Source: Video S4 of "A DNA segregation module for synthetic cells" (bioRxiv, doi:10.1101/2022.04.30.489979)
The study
No living cells are used. The authors build droplets from two populations of Y-shaped DNA motifs, each binding its own kind through sticky ends. A six-arm DNA linker joins the populations and here carries light-cleavable groups. They study how the droplets behave after the linker is cut, in bulk, in water-in-oil droplets and in giant unilamellar lipid vesicles (GUVs).

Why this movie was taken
It tests the light-triggered system inside a fluorescently labelled GUV. Confocal time lapse; 405 nm light (5 mW, 1 min) was applied locally to cut the linker, with heating: 25 to 45 °C, 5 min at 45 °C, then 50 °C for 90 min, then a further increase (end value not available). When the illumination falls relative to the first frame is not stated. Panels: upper left, green DNA population; upper right, blue DNA population; lower left, fluorescence composite (overlap looks cyan); lower right, brightfield. Yellow-orange appears to be the GUV membrane label (dye not stated). Printed clock 0 to 112 min; scale bar 10 µm.

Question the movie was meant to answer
How are the two DNA populations arranged inside the vesicle over time, after local illumination and during heating?

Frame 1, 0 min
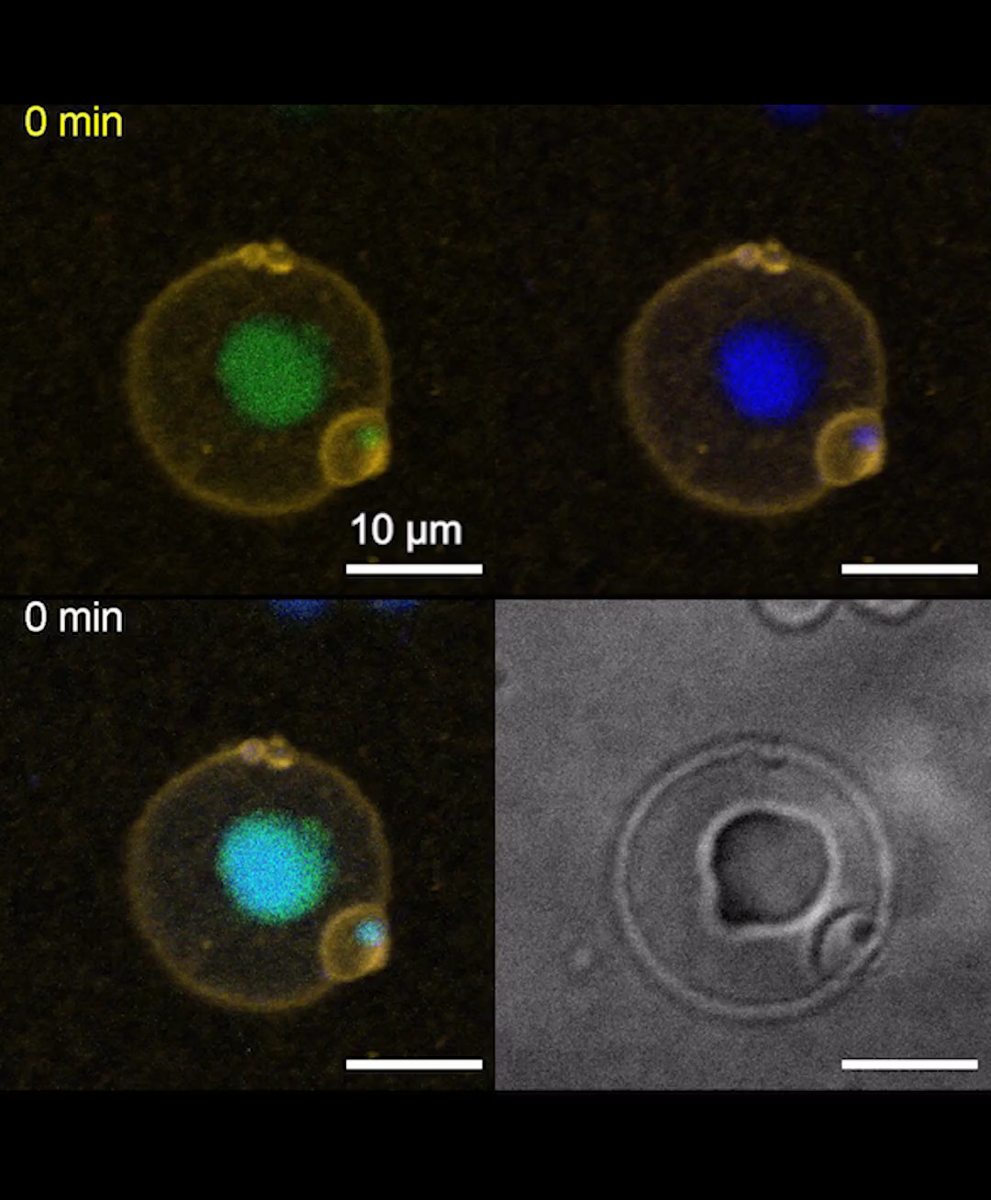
The system is a cell-free mimic of a compartment: a lipid vesicle about 19 µm across enclosing a DNA condensate of about 8 µm. Y-shaped motifs of each DNA population pair through their own sticky ends, so each could form a separate phase, and the six-arm linker bridges both kinds and holds them in one mixed droplet. Cutting its light-cleavable groups should remove that bridge, leaving like-with-like binding to favour demixing. Heating should weaken sticky-end pairing, letting motifs exchange partners, the condensate flow and eventually, if hot enough, dissolve. The movie tests whether this works inside a closed membrane.

At the start the two populations are still largely mixed, since their signals overlap through most of one central body, with little DNA signal in the surrounding lumen. The first population (upper left panel) reaches slightly beyond the second at one edge, which could be early demixing, uneven assembly or channel offset; the timing of the light pulse is unknown. The condensate's angular brightfield outline suggests a stiff, gel-like network that has not relaxed to a sphere, though material above or below the confocal plane could add that corner. A smaller vesicle at the membrane holds its own mixed condensate, probably a separate compartment.

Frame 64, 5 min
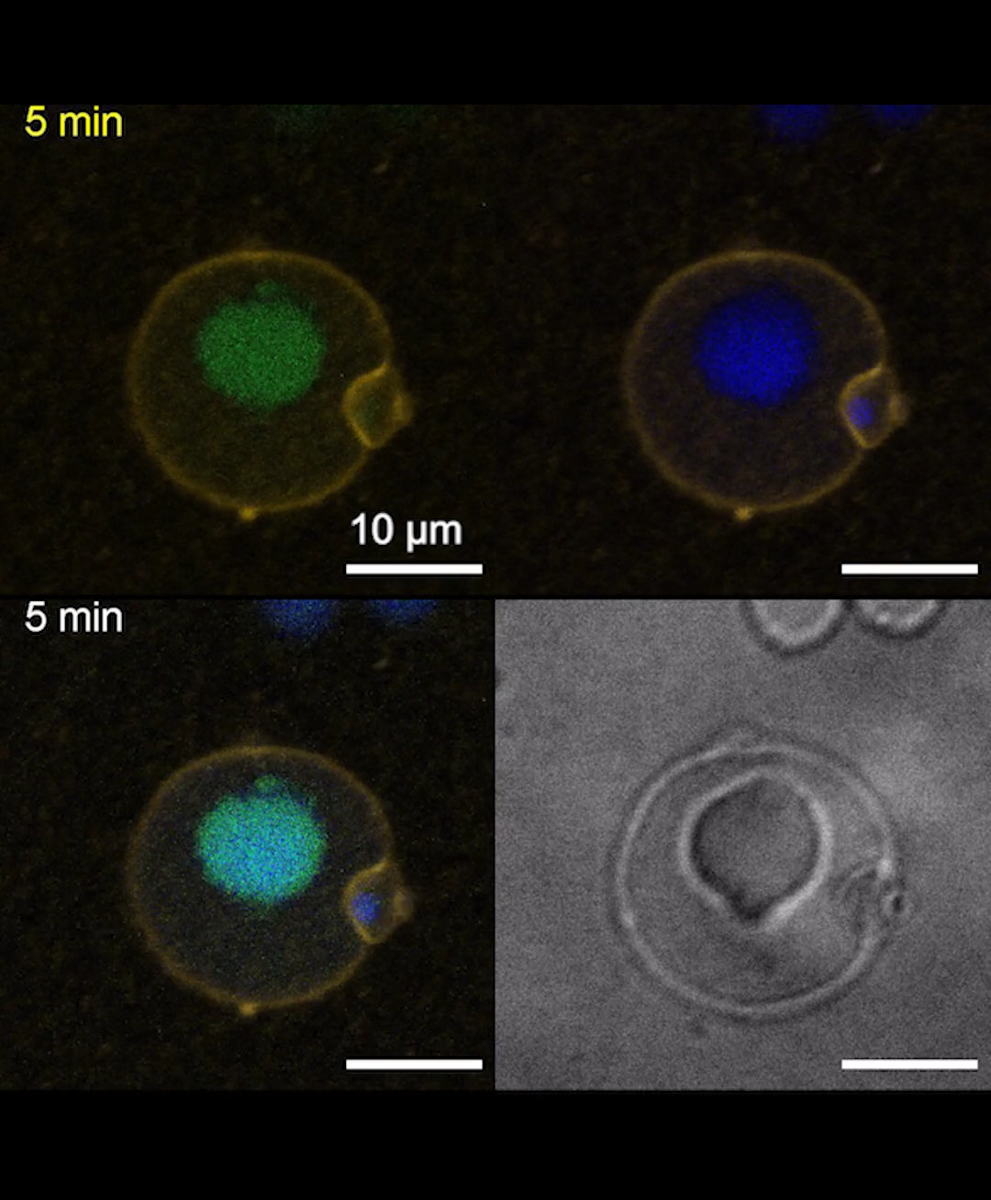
The central condensate is swelling but has not demixed. Both populations still fill the same body, which widens from about 8 to 9 µm from roughly 4 min on, while the vesicle's diameter holds. That is about a third more volume, and the first population dims by about as much as such dilution predicts. The second population dims slightly more and looks more spread out, so a little may be leaving, although a focal shift or bleaching could contribute. Warming probably weakens sticky-end pairing, so the network takes up solvent. If the stated ramp began at clock 0, it would reach 45 °C at about 3 min, just before the swelling.

Small patches rich in the first population now sit at the rim, including a rounded knob on the side nearest the membrane. Their position changes over the interval, which argues against the fixed channel offset I considered earlier and favours real local enrichment, perhaps early sorting. The brightfield corner persists but has moved to the opposite side from the knob, so the condensate probably turned or deformed without fully rounding up.

The small vesicle has shifted along the membrane, and its condensate now shows mainly the second population. That could be altered composition or a different optical section.

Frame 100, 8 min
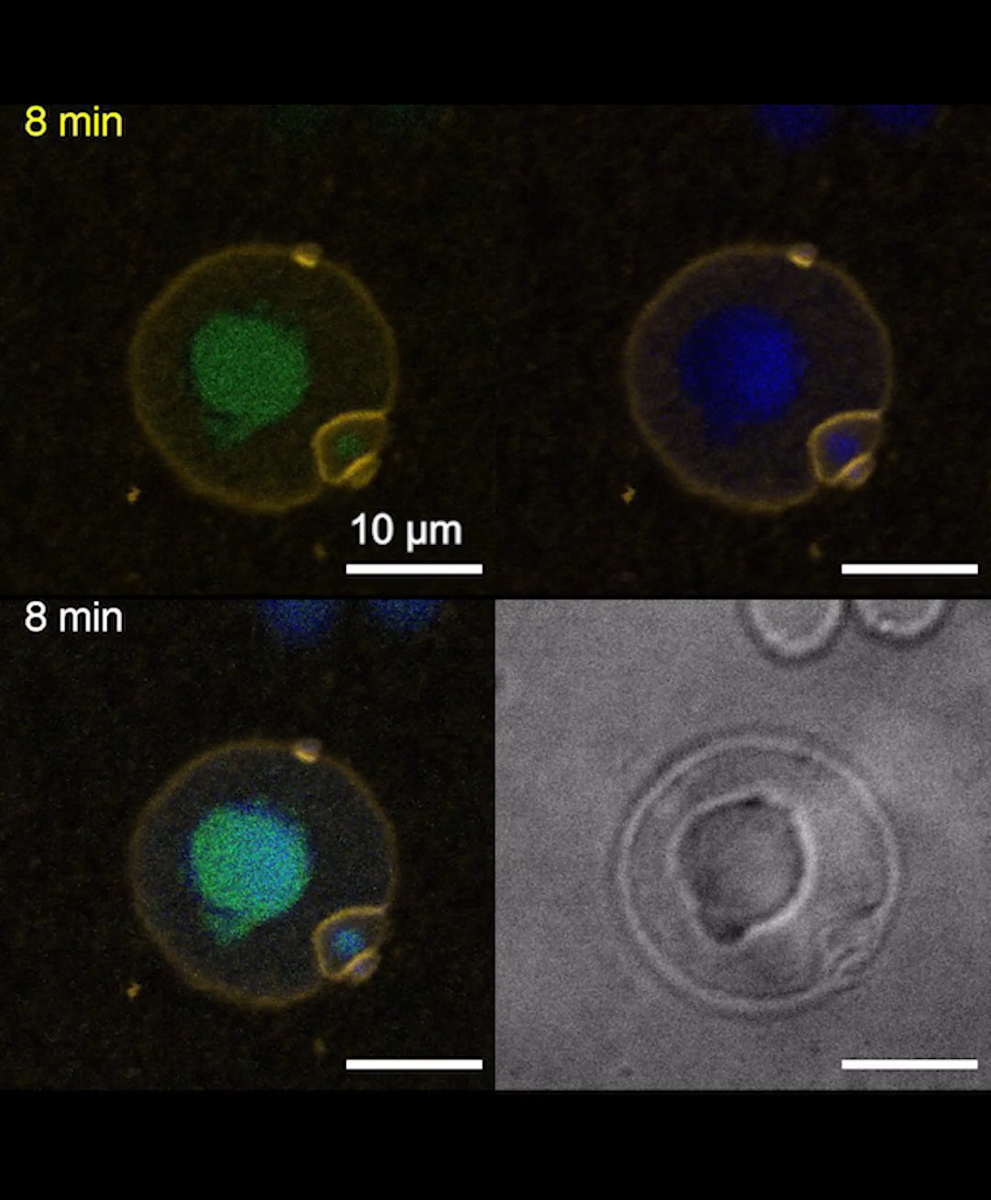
The condensate has begun to sort its two populations, although much of its body is still mixed. Swelling has stopped at about 9 µm, yet the second population's signal in the body falls by about a quarter in 3 min, against about a tenth for the first. Bleaching alone fits poorly, because the second population faded far more slowly before the swelling. Second-population motifs are probably beginning to leave.

The first population now fills a more sharply bounded central domain and a tapering projection. The second is weaker on one flank, stronger on the opposite flank, and extends beyond the first as a thin, patchy fringe. The uneven mixture appeared around 6 min and the fringe became clearer by 7 to 8 min. This fits like-with-like binding overcoming a weakened or cut linker bridge, but the movie cannot separate warming from cleavage.

The projection lines up with the persistent brightfield corner, so that corner is at least partly DNA rich in the first population. The outline remains angular, suggesting slow, gel-like relaxation.

The small vesicle left the optical section and returned with both populations visible, so its earlier apparent one-sided composition was probably a sectioning effect. Similar focal drift or rotation could exaggerate some of the sorting in the main condensate.

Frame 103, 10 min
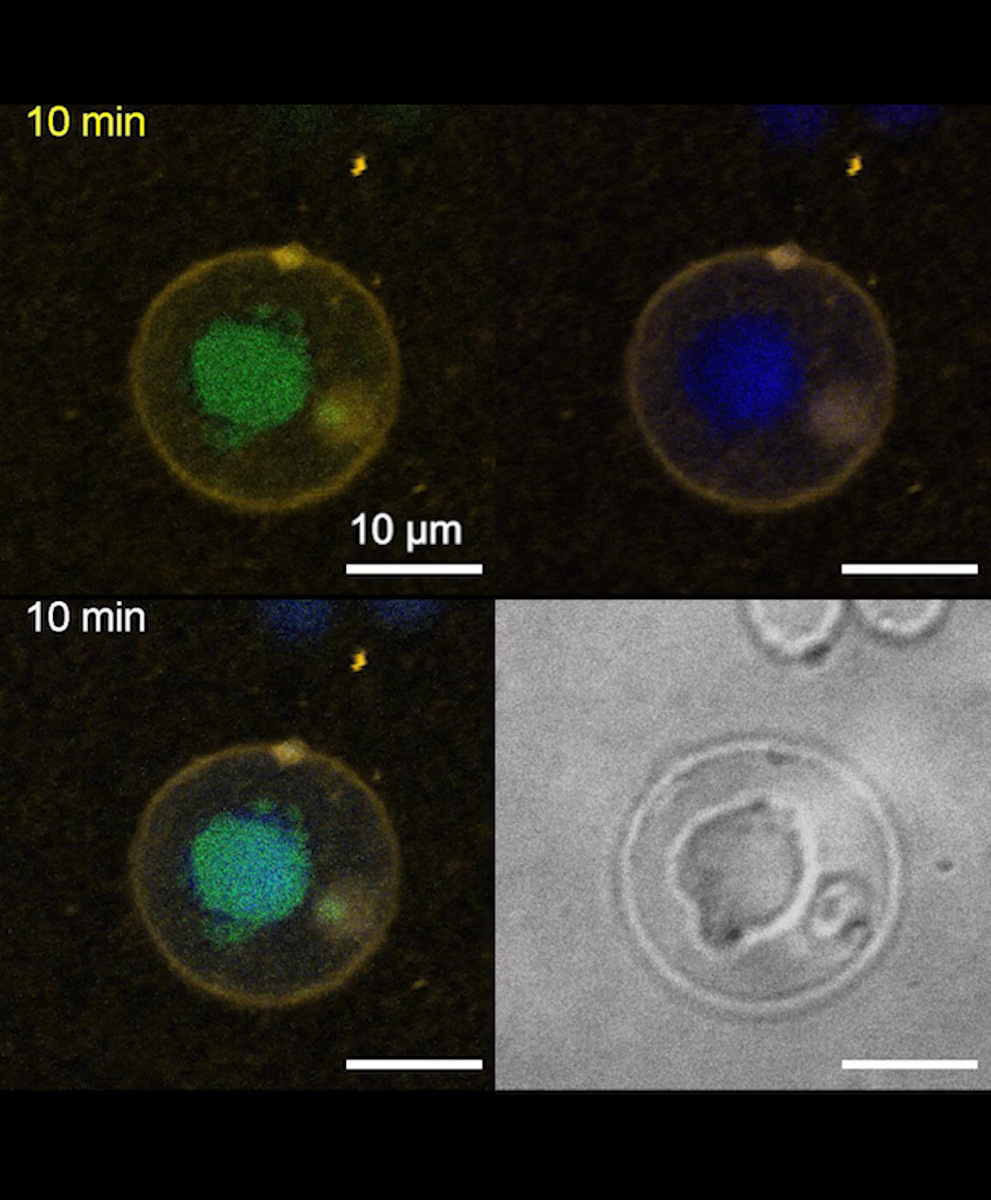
The condensate keeps sorting at its edges while its core stays mixed. The first population now forms small rounded lobes on the side opposite the tapering projection, where the second population is faint or absent. The projection too has lost most of its second-population signal. The second population still overlaps the first through the centre and shows as a thin fringe along the flanks. Edge motifs probably rearrange first because fewer neighbours hold them, so like-with-like binding can gather them into small domains before the crowded interior follows.

The recording skips from 8 to 10 min, and its detection of the first population then rises more than that of the second, so the lobes look bolder without the core's composition having changed. If the heating began at clock 0, this break falls at the step from 45 to 50 °C. A changed optical section could also reveal lobes that were already there.

The brightfield outline is now lobed, with a notch beside the projection, so interfacial tension has not yet rounded the gel-like network. The great vesicle keeps its size and shape.

The small vesicle now overlaps the lumen in projection and is out of focus, so its apparent first-population bias is unreliable evidence of sorting.

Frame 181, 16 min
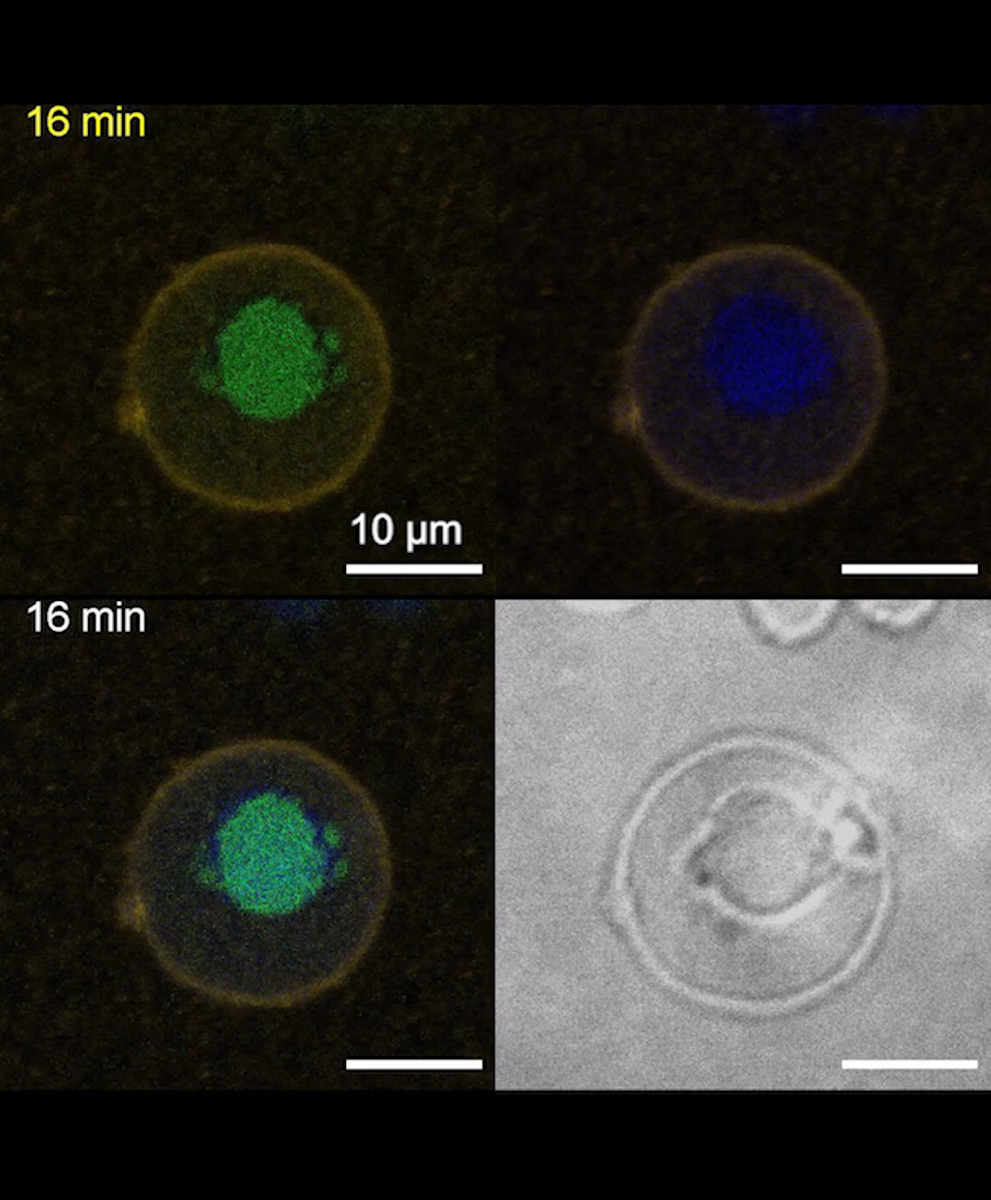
The condensate is separating more clearly at its rim, while its core keeps both populations. The lobes and the former projection now show as small rounded patches of the first population on opposite flanks. Material rich in the second population lies between them and the core, and widens the body beyond the first population there. This layering fits like-with-like binding gathering motifs into domains that still adhere to one another, possibly through residual linker, although the movie does not show linker cleavage.

The patches probably moved to the flanks as the condensate turned, since both sets shift in the same rotational sense. The core has not clearly shrunk, and the brightfield outline now tapers toward the flanks that carry the patches, so surface tension has still not rounded the whole assembly. Rotation or focal drift could also reveal more of the fringe.

The small vesicle came into focus around 13 to 14 min with a mainly second-population condensate, shortly after looking mixed; sectioning remains the likeliest reason. The large vesicle stays intact.

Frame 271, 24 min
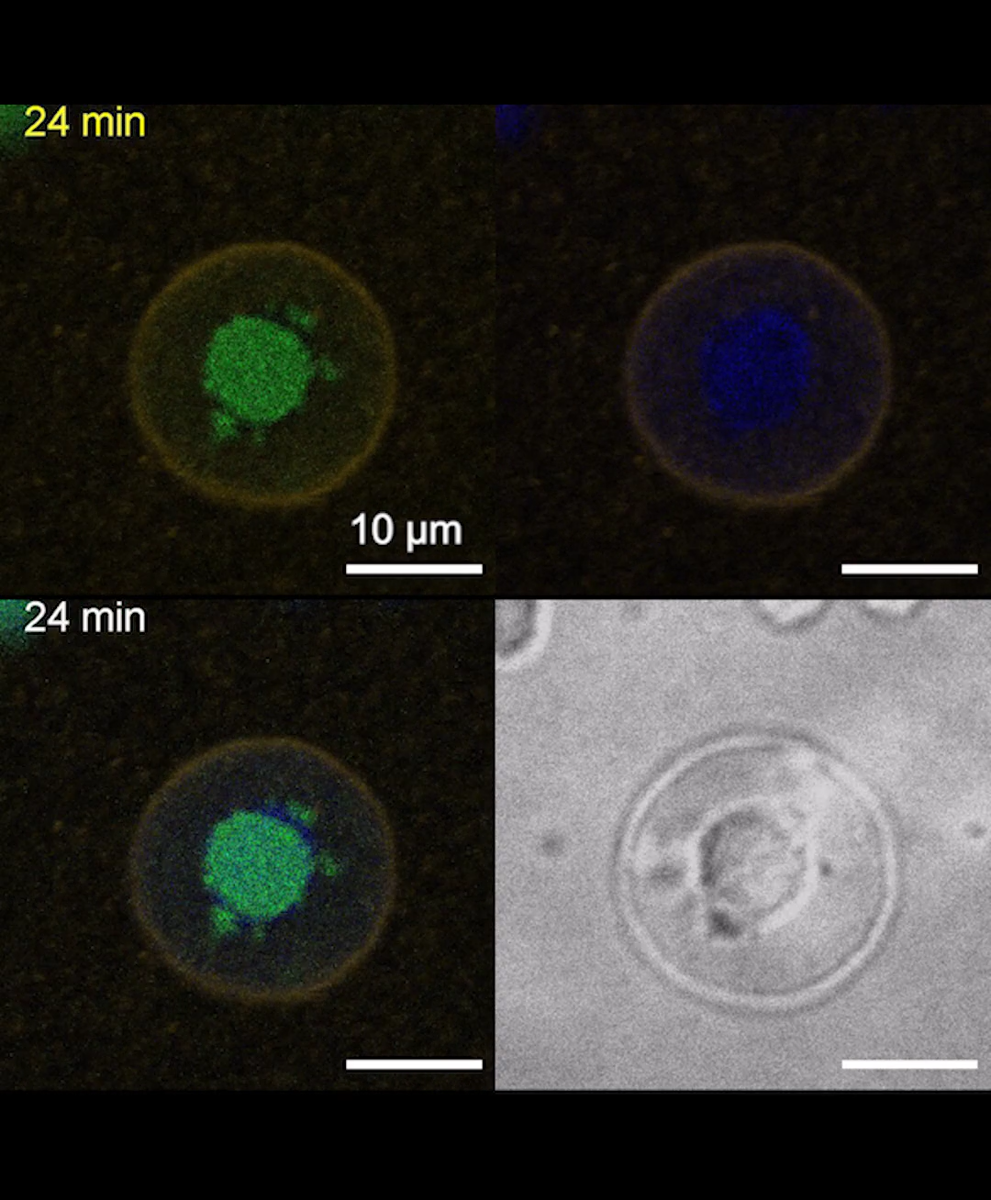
The condensate has settled into a sorted but linked arrangement: a rounder core still holding both populations, ringed by small satellites of the first population. Second-population-rich material fills the gaps between core and satellites. As the assembly drifts and turns through the lumen, the satellites largely travel with it, so this material probably acts as an adhesive layer, held by residual or uncut linker. The satellites have not fused with one another or been drawn back into the core, which suggests slow, viscous or gel-like DNA, or a layer that keeps them apart.

The core is now about 8 µm across and nearly circular in section, and brightfield shows it as a round body with separate small bodies beside it. The angular outline I attributed to a stiff network therefore probably came partly from these satellites and the overlapping small vesicle. Second-population signal in the core looks somewhat weaker, through exchange, bleaching or focus. Complete demixing has not occurred, and the membrane remains intact.

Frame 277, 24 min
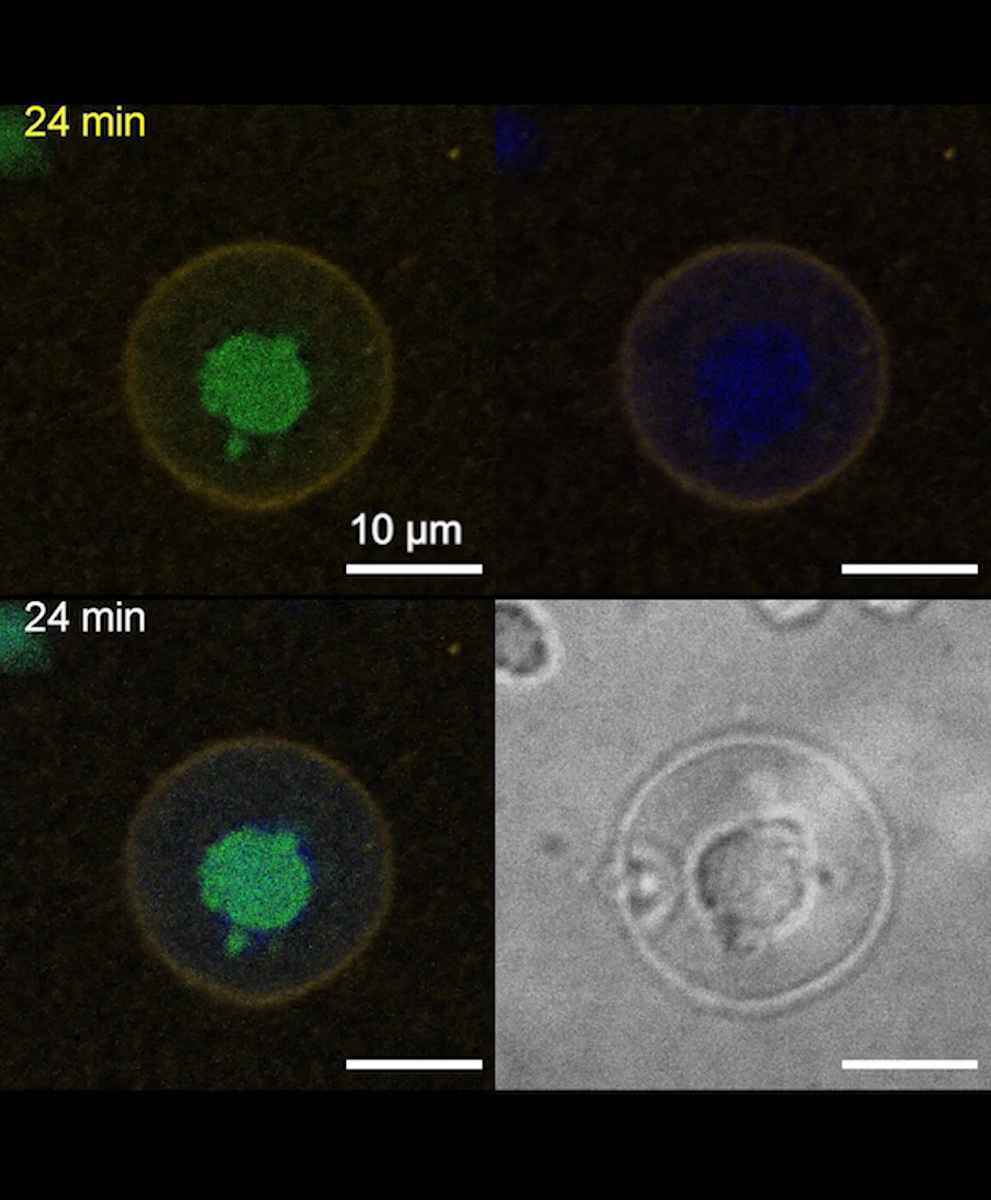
The condensate has mainly shifted and turned within the same clock minute, and its sorting has not clearly advanced. The core, still about 8 µm wide and holding both populations, has moved roughly 1 µm through the lumen. Fewer satellites now show first-population signal, but the small body on one flank persists in brightfield where that signal has gone. At least that satellite has probably left the confocal plane rather than dissolved or been absorbed.

On the same side as the earlier upper satellites, a knob of the first population now touches the core. It could be a satellite starting to merge, which would weaken my view that satellites stay apart, but overlap after rotation is equally possible. On the opposite side, second-population-rich material fills the space around the remaining satellite's neck, supporting an adhesive layer that wets both bodies.

The small vesicle is sharper in brightfield yet lacks DNA signal, so its condensate probably lies outside the confocal section.

